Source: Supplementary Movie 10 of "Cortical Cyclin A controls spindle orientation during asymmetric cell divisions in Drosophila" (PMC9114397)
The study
The authors film sensory organ precursor (pI) cells, which divide asymmetrically within the epithelium of the pupal notum, and test whether the cell cycle protein Cyclin A (CycA) has a role in orienting the mitotic spindle.

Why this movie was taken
It compares Mud, the fly homologue of NuMA, a protein that helps anchor the spindle at the cell cortex, in a control pI cell (left, "Ctr") and a pI cell with CycA knocked down by RNAi (right, "CycARNAI"). Living pupae, 16-17 h after pupa formation. Green: Mud::GFP under the endogenous mud promoter. Red: histone H2B::RFP driven by neuralized-Gal4, marking the chromosomes of sensory cells. The left panel is black in the last frame. The general methods give z-stacks with 1 µm steps every 3 min; the interval for this movie, its scale and its orientation are not stated (posterior is to the right in the other movies).

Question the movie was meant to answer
Where is Mud in the pI cell during division, and does its distribution differ when CycA is reduced?

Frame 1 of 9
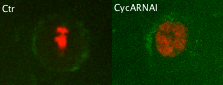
The sensory organ precursor (pI) divides within the notum epithelium into two daughters with different fates, normally along the anterior-posterior axis, so its spindle must line up with its polarised fate determinants. From earlier work, Frizzled/Dishevelled at the apical posterior cortex and Pins with Gαi at the basal anterior cortex each recruit Mud (PMC12084343), which engages dynein to pull on astral microtubules. CycA, a Cdk1 partner best known for mitotic entry, is reduced here to ask whether it also influences where Mud sits. The movie's caption places posterior to the right.

The control pI is already in mitosis, probably late prometaphase or metaphase: its H2B-marked chromosomes are compacted into an uneven bar, with some not yet neatly aligned, at the centre of a rounded cell. Mud outlines the cortex discontinuously, stronger on the anterior side and along the posterior and lower posterior side, which face the two faces of the bar. A spindle perpendicular to this bar would point roughly toward those sides, though microtubules are unlabelled.

The CycA-depleted pI is earlier, in G2 or early prophase: its chromatin still fills a large round nucleus, with a darker, probably nucleolar, gap. Mud forms a patchy, probably cortical arc around the anterior side of the nucleus and over one flank, while the posterior side shows only a few small puncta. Because the stages differ, and background is higher here, Mud cannot yet be compared.

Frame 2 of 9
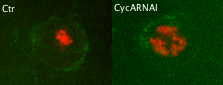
The CycA-depleted pI is now clearly in prophase: its chromatin has condensed into separate thick clumps around a clearer centre, yet still occupies a nucleus-sized sphere. Chromosomes condensing against a largely intact nuclear envelope would give this arrangement, although the envelope is unlabelled. The knockdown therefore does not block mitotic entry in this cell; residual CycA or Cyclin B with Cdk1 could drive it. Mud persists as a broken arc on the same anterior side, now with a clearer gap from the chromatin, which supports a cortical position, probably as the cell rounds up. No posterior crescent stands out from the background.

The control pI has not separated its chromatids. Its chromosomes form a shorter, tilted cluster, perhaps because the spindle is rocking while they align, or because the optical plane cuts them differently. Mud now traces a more continuous crescent along the posterior and lower posterior cortex, with a similarly bright but shorter patch at the anterior cortex, consistent with two cortical pools. The cells still differ in stage, so CycA's effect on Mud cannot be judged yet.

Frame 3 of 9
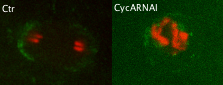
The control pI has entered anaphase: cohesin has presumably been cleaved, and its sister chromatids now form two well-separated sets, each with paired streaks stretched along the spindle axis, as expected of arms trailing behind pulled kinetochores. The cell has lengthened along the same axis, only about 10° from the horizontal, so the tilt seen earlier did not persist as an oblique division. Each set faces a Mud-bearing cortex, which fits Mud-dynein pulling on astral microtubules, although force is not measured. Mud is now a strong crescent at the anterior cortex and a weaker, broader band at the posterior, a shift from the near balance before. Stronger anterior than posterior Mud has been reported in wild-type precursors (PMC12084343), though because the spindle is tilted in depth, the optical plane could also change the ratio.

The CycA-depleted pI has condensed its chromosomes further into thick rods around a clear centre. Their outline is now irregular, so the nuclear envelope is probably breaking down, in late prophase or early prometaphase. Mud now occupies two layers. The arc persists away from the chromatin on the anterior side and thinly over one flank, where it is probably cortical. A second set of patches lies against the chromatin on roughly opposite sides, with a few puncta toward the posterior; these may be Mud at the nuclear rim or at forming spindle poles.

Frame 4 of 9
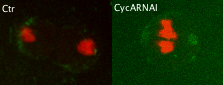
The CycA-depleted pI has gathered its scattered chromosomes into a compact, upright bar, so spindle microtubules have probably captured and congressed them by late prometaphase or metaphase. The gap across the bar most likely separates chromosome groups within an uneven plate. Early anaphase along the bar's length is a less likely alternative, as the blocks are unequal and Mud lies to either side of the bar. Mud marks the anterior cortex as a thin arc. On the posterior side it forms a compact, grainy patch at or just inside the cell edge, where a perpendicular spindle would point, with a smaller spot nearby. This differs in form from the control before anaphase, whose posterior Mud ran as a crescent along the cortex, and the patch could be a spindle pole instead of a cortical pool. Mud therefore lies on both sides, but a posterior cortical crescent is not apparent.

The control pI has reached telophase: its chromatids have merged into two compact masses close to opposite ends of the cell. Cortical Mud has thinned and become more broken but has not gone: a crescent still wraps the anterior set and a weaker arc runs along the lower edge of the posterior half. A small Mud spot now sits on the outer side of the posterior chromatin, where a centrosome inherited from the spindle pole would lie.

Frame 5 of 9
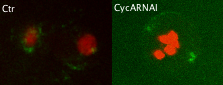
The CycA-depleted pI remains before anaphase, and its spindle has probably rotated. Its upright chromosome bar has become a tilted, uneven cluster with one clump detached but roughly in line with it, so an incompletely aligned plate is more likely than separating sister sets. Mud has shifted too: a thin cortical arc with a brighter spot lies at the upper anterior side, and the posterior patch has moved down and condensed into a smaller, stronger spot. The line between these sites is roughly perpendicular to the tilted plate. Cortical Mud could be steering the spindle, but a patch that tightens and turns with the chromosomes also fits a spindle pole with its Mud, and a changed optical plane could contribute. Mud is therefore still on two sides with reduced CycA, but as an arc at the anterior and only a spot at the posterior.

The control daughters are probably re-forming nuclei and decondensing chromatin, as the posterior mass is larger, rounder and dimmer. Mud now surrounds the anterior chromatin in patches, while the spot on the outer side of the posterior chromatin has stayed with it, which supports a centrosome; an arc below the posterior daughter is probably residual cortical Mud.

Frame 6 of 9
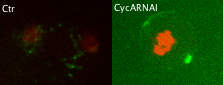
The CycA-depleted pI is still aligning its chromosomes: the clump that was detached has rejoined the main mass, leaving only a small gap. This supports the reading of late congression rather than sister separation. The cluster remains tilted, and Mud still lies on either side of it, as a smoother cortical arc with a bright streak at the upper anterior side and an intense compact spot at the lower posterior side. The whole panel is displayed brighter from this frame, so only part of the spot's gain can be biological. The two sites lie about equally far from the chromosomes, and the spot sits close to the cell edge, so position alone cannot separate cortex from a spindle pole pressed against it. Its compact shape, without a crescent along the posterior cortex, favours a pole. The Mud axis has barely turned since the last frame, suggesting the spindle has settled at this oblique angle.

The control daughters are probably moving into interphase, their nuclei fainter and more diffuse. The posterior nucleus has lost about two thirds of its total H2B signal, more than spreading by decondensation would explain, so it has probably left the imaged planes. Mud forms scattered puncta around the anterior nucleus and a broken chain between the daughters, near the posterior one, possibly along their new interface.

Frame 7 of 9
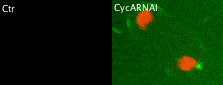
The CycA-depleted pI has passed through anaphase and reached late anaphase or telophase, so reduced CycA did not prevent chromatid separation in this cell. Its single cluster has become two compact, well-separated chromatin masses with no visible bridge; the short tail on the anterior mass may be trailing arms.

The sisters separated along nearly the same oblique line that joined the two Mud sites in the last frame, supporting a spindle already settled there. This axis lies about 46° from the horizontal, against about 10° for the control at anaphase. With posterior to the right, this cell divided well off the anterior-posterior axis. In other work 71% of wild-type precursors divide within 30° of it (PMC12084343), so one cell fits misorientation but cannot prove it.

Mud is unequal at the two ends. It forms a cortical cap around the outer side of the anterior chromatin, extending over its top. The posterior end has a bright spot touching the outer side of the chromatin and only a thin, weak arc along the posterior-facing flank. The gap between spot and chromosomes closed from about half a cell width to contact, as expected when chromatids are pulled to a spindle pole, so the spot is probably centrosomal. The control is no longer shown.

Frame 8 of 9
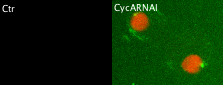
The CycA-depleted pI is leaving mitosis: its two chromatin masses have become larger, smooth, evenly textured spheres, and the anterior one has lost its tail. Trailing arms have probably been drawn in as nuclear envelopes re-formed and chromatin began to decondense, so reduced CycA did not visibly prevent nuclear reassembly here. The nuclei lie slightly farther apart, on a somewhat less steep line, so the daughters have probably shifted or settled after separation.

Mud is redistributing too. The bright spot on the outer side of the posterior nucleus moved with it, and a weaker spot now touches the anterior nucleus, also facing away from its sister. This pairing further favours Mud at centrosomes inherited from the spindle poles. The anterior daughter's cortical Mud has not disappeared: it is now brightest as a streak close along the lower side of the nucleus, joined to the remaining outer arc, with a fainter line on the opposite side. Together they partly enclose this daughter, so they are more likely its residual cortex than the new interface between the daughters. The posterior daughter shows no comparable cap.

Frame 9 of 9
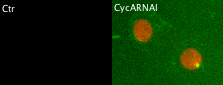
The CycA-depleted daughters are moving into interphase: their nuclei have grown by about a fifth in area, and their H2B signal is dimmer and more mottled while its total holds steady, as expected when chromatin decondenses and nuclei import protein. The nuclei have also moved back toward each other, onto a less steep line. They may be recentring as each daughter relaxes after cytokinesis, so their present line is a poorer guide to spindle orientation than the line at chromatid separation.

Mud has largely left the anterior daughter's cortex: the bright streak is gone, leaving a faint, patchy rim close around the nucleus and weak strands on the side toward its sister. The rim resembles the Mud that surrounded the control's anterior nucleus after division. The short streak farther out cannot be assigned to this cell. The bright spot stayed with the posterior nucleus and now overlaps its edge, which further favours a centrosome over cortex. The anterior nucleus has almost lost its outer spot.

Overall, this CycA-depleted cell had an anterior cortical arc of Mud before anaphase but, at the posterior, a probable spindle-pole spot and no crescent like the control's. It also divided obliquely. One cell with higher background cannot show how consistent or complete that posterior loss is.

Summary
A pI cell divides asymmetrically within the notum epithelium, so its spindle must align with its polarity. From other work, Fz/Dsh at the posterior and Pins/Gαi at the anterior recruit Mud, which engages dynein to pull on astral microtubules (PMC12084343). The caption places posterior to the right. The frame interval is unstated; if the general 3-min step applies, nine frames span about 24 min.

The control pI starts near metaphase with cortical Mud on its anterior and posterior sides (frames 1-2). It enters anaphase by frame 3, elongating about 10° from the horizontal between a strong anterior and a weaker posterior Mud crescent. By frame 4 it is in telophase with thinner cortical Mud and a spot beside the posterior chromatin, and by frames 5-6 it is re-forming nuclei.

The CycA-depleted pI begins in late G2 or prophase with Mud mainly on its anterior side (frames 1-2). Its envelope probably breaks down around frame 3. It aligns its chromosomes between an anterior Mud arc and a compact posterior spot while its plate tilts (frames 4-6). It has separated them at about 46° by frame 7, and its nuclei re-form (frames 8-9). Reduced CycA therefore did not block mitosis here.

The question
This movie answers the question for one cell of each genotype. In the control pI, Mud forms crescents at both spindle-facing cortices around metaphase and anaphase (frames 1-3). The CycA-depleted pI keeps the anterior arc (frames 1-7) but shows no posterior crescent before anaphase. Its posterior Mud is a compact spot (frames 4-6) that later travels with the posterior nucleus (frames 7-9), so it is probably a spindle pole. This agrees with the caption, which reports no posterior crescent after CycA RNAi. Only a weak arc appears on the posterior flank in frame 7. The oblique division fits misorientation. In other work, the CycA-binding site of the scaffold Meru is needed for normal posterior Mud and spindle alignment (PMC12084343). The comparison is limited by one cell each, higher background in the knockdown, a brightness step at frame 6 and no control prophase.

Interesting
1. In the CycA-depleted cell, anterior Mud is already present in prophase and no posterior crescent follows. CycA may act on the posterior pool only, leaving Pins/Gαi recruitment intact. Confidence is moderate, given the caption and the Meru work. Test: quantify cortical Mud at both poles from G2 onwards in both genotypes, excluding centrosomes, with a polarity marker.

2. A bright Mud spot follows the posterior CycA-depleted nucleus through frames 7-9, while its sister's spot is weak and nearly lost. The control's posterior daughter has a similar spot (frames 4-6), so the spot is not specific to CycA loss. Centrosomes may carry unequal Mud. Centrosomal identity is likely; the inequality is uncertain because of focus. Test: film Mud with a centrosome marker in full z-stacks.

3. The CycA-depleted plate tilts between frames 4 and 5 together with the Mud sites, while a chromosome clump is still detached. With only anterior cortical Mud, the spindle may lack a posterior anchor and drift. Uneven plates also appear in the control pI cell of Supplementary Movie 1, so the clump need not reflect CycA loss. Confidence is low to moderate. Test: image tubulin, kinetochores and Mud, then ablate astral microtubules on each side.

